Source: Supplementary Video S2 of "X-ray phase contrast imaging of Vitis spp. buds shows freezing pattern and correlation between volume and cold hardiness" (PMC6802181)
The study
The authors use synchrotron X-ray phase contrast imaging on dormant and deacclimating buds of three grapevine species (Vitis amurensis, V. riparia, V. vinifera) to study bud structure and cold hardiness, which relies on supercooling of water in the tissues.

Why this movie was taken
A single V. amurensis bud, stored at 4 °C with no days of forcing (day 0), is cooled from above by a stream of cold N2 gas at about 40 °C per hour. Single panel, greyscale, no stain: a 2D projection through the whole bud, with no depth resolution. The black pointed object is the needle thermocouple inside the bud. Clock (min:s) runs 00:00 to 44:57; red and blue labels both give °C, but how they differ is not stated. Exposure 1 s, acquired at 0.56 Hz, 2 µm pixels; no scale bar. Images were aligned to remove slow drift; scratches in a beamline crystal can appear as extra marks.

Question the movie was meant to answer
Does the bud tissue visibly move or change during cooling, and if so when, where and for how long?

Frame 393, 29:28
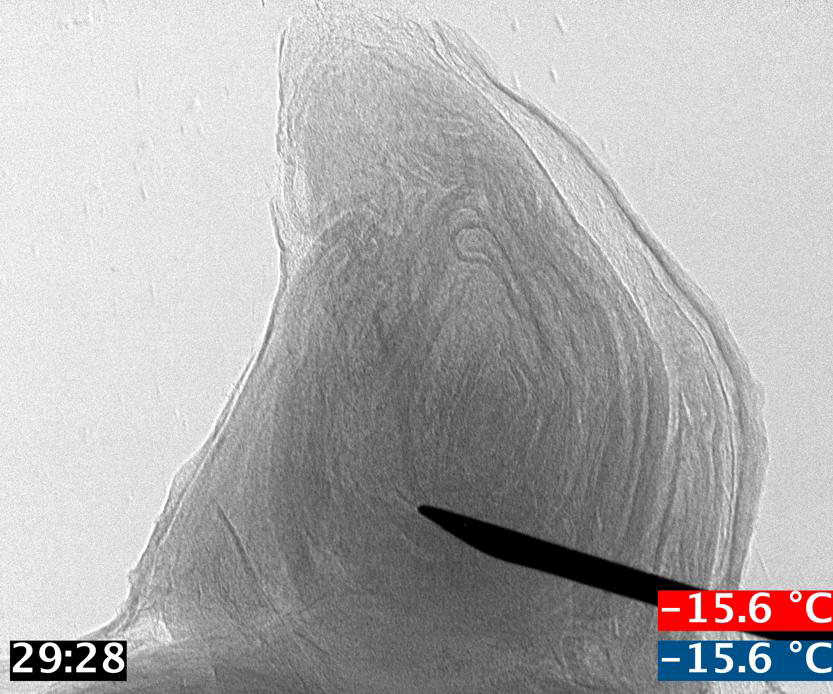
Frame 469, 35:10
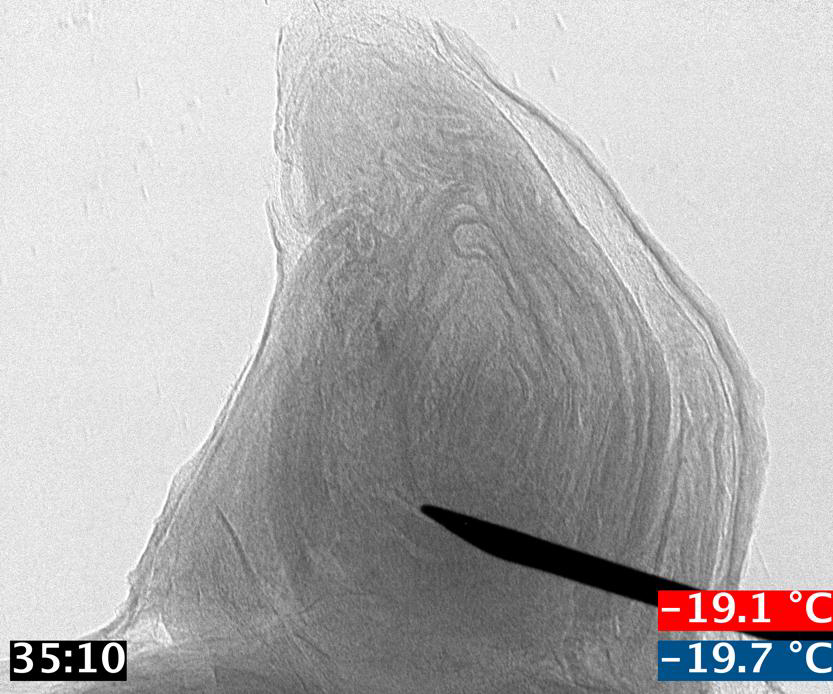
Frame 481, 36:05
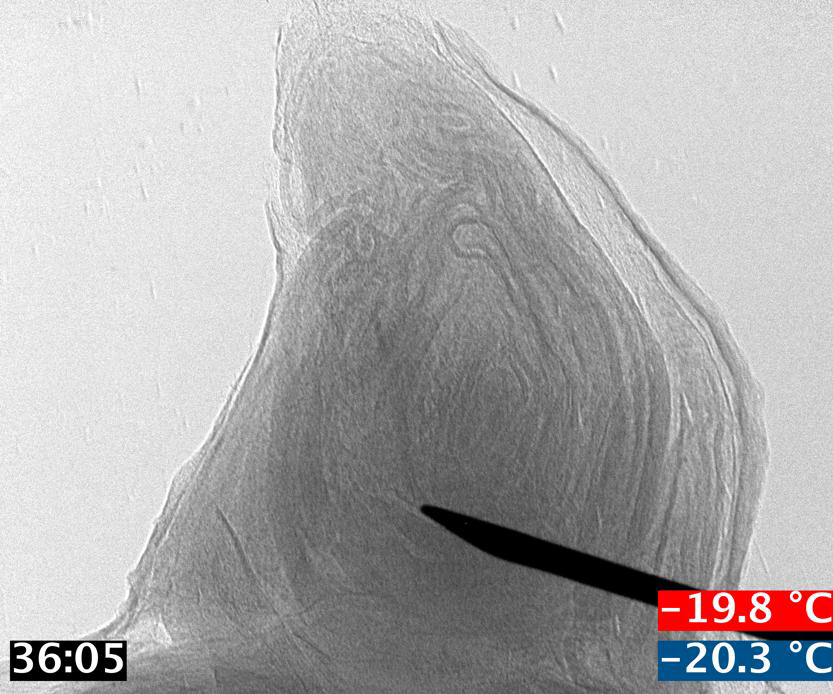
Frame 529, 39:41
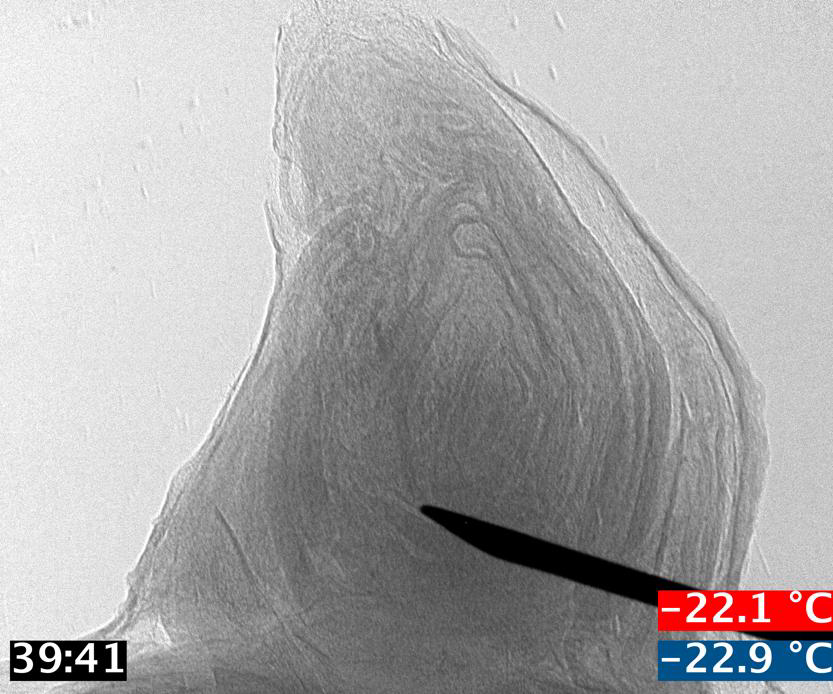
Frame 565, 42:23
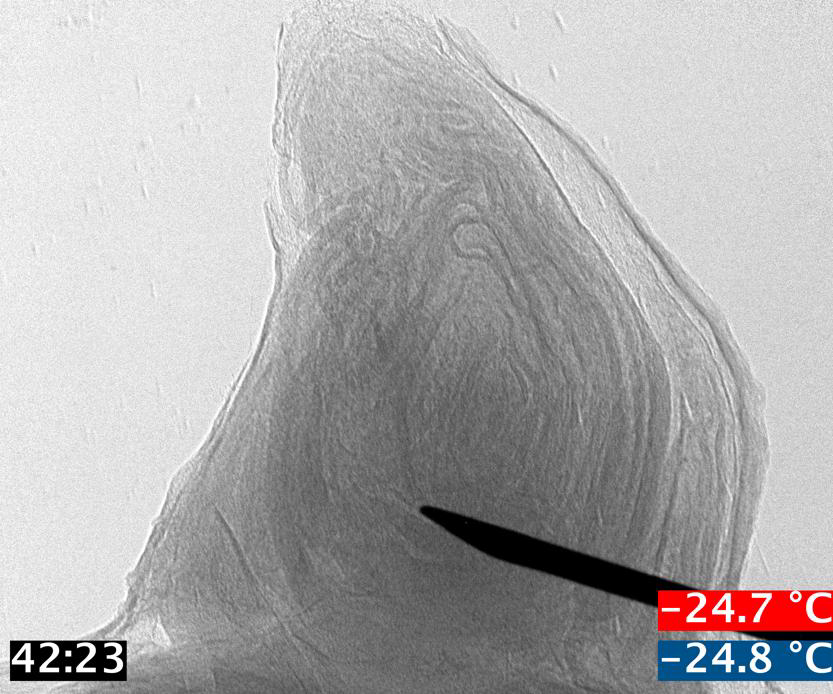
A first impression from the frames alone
A levelled-off heat tail coincides with the fastest rise of the tip. After the first burst, the excess over the reference falls to 0.6 °C by 34:39, then stays at 0.6 °C at 35:10 and 0.5 °C at 36:05, before reaching 0.3 °C at 37:12 and 0.2 °C at 38:29. The notes place the fastest tip rise at 35:10–36:05, inside this near-plateau. Passive relaxation of outer layers would release no latent heat, so the coincidence favours ice still forming, perhaps in the upper folds. Readings rounded to 0.1 °C and one bud make this suggestive only.

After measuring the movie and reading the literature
Apparent heat plateau is a labelling artefact
In one freezing grapevine bud the tip does rise fastest about three minutes after the main burst of heat, but the "levelled-off heat" at that moment comes from straight lines joining a few temperature points in the video labels, and the paper's own temperature curve shows no plateau there.

The question was whether this V. amurensis bud still released latent heat while its tip rose fastest, which would favour ice in the upper folds over passive relaxation. The deciding test, the raw thermocouple file, is not available; the published plot stands in for it, read by eye.

The label temperatures cannot answer the question. Reading all 600 label pairs shows that blue is one straight ramp and that red equals it for 428 frames, then follows five straight segments with knots near frames 429, 443, 457, 523 and 534. Residuals equal rounding error. The reported 0.6, 0.6, 0.5, 0.3 and 0.2 °C lie on one drawn line from frame 457 to 522. Labels are drawn this way in 3 of 3 movies. Fig. 7d shows a smooth, slowing decay through 35:10-36:05 and no shelf.

The motion is real, in 1 of 3 buds. The right tip rises fastest at 35:26 (1.97 px/min) and the left at 35:53, against a pre-freezing sd near 0.05, with centre and needle almost still. Some measurements blur the coincidence: the tip's left outline moves sideways fastest at 34:48, the left tip has a second episode nearly as fast around 39-40 min, and the paper's top-region similarity index falls mostly before about 35:30. Upper folds peak earlier, at 33:38, and were almost still when the tip surged, which is against ice in the folds driving it. Neither other bud shows a delayed surge.

The paper already describes distal scales freezing last as they unfold, and freezing continuing while temperature falls. Whether this surge is ice in the tip or slipping scales is untested. I lean to the paper's reading, about 60%, on motion alone.

One by-product is a lead only. Fig. 7d has a small unmarked inflection at about 36:38, and the left lower outline starts outward at 36:27-36:41, by about 0.6 px. Fig. 4a marks an accessory bud on each flank, so the second one may have frozen separately. Against this, only one of three small inflections has flank motion, the same outline also moves at 39:14 and near 44:00, and scratches drift about 0.3 px the same way. I give it one in four.

Verdict: the heat plateau is a labelling artefact; the late tip motion is real and already in the paper.

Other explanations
(1) Ice still forming in the upper folds and feeding a heat plateau: under 5% as a heat claim. Against: no plateau in Fig. 7d; the folds had slowed to about 0.1 px/min at the surge. Not excluded: ice in the thin tip itself, too far from the needle or too little to register.
(2) Passive mechanics, tip scales slipping or unfolding after being pushed: about 35%. For: brief local step, sideways then upward motion, scales sliding apart (a check map). Against: only the paper's reading of the same motion as freezing. No test here separates (2) from freezing of the tip.
(3) Registration or scratch artefact for the tip step: under 5%; centre and needle are still and neighbouring tiles move together.
(4) Ordinary cooling of a warmed bud accounts for a decaying residual with no new ice; compatible with Fig. 7d (inference, not modelled). A residual temperature excess is not a heat rate, so the first reader's argument against passive relaxation does not follow.

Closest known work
Nearest: PMC6802181 (opened; source). Same bud, same late distal-scale motion, same claim that freezing outlasts the temperature rise. Left as new: only the timing of the tip's upward peak (1 bud) and that the labels are drawn lines.
PMC6521125 (opened): infrared thermography of buds of 37 woody species; ice spreads through a bud within seconds; no tissue displacement in the passages read.
PMC2788418 (opened): X-ray of freezing insect larvae; one gut froze 67.6 s after the body without a second exotherm, the nearest analogue of late local freezing without a heat signal; different organism.
PMC9115472 (opened): cranberry bud ice barrier by thermography; no tissue displacement in the passages read.
PMC5725666 (not opened; abstract): spruce bud supercooling and ice barrier.

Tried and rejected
Whole-region cross-correlation under-recovered an injected shift in several regions (left edge -0.64 and outer scale -1.15 for a true -1.7 px) and jumped between fixed scratches and tissue, so gradient tracking over short baselines and outline tracking were used. Two scripts failed or gave no output and were rewritten. No duplicate frames. Deconvolving the labels was not attempted: it would return only the knots. Fig. 7d was read by eye and its 0.1 °C detail is not recoverable.

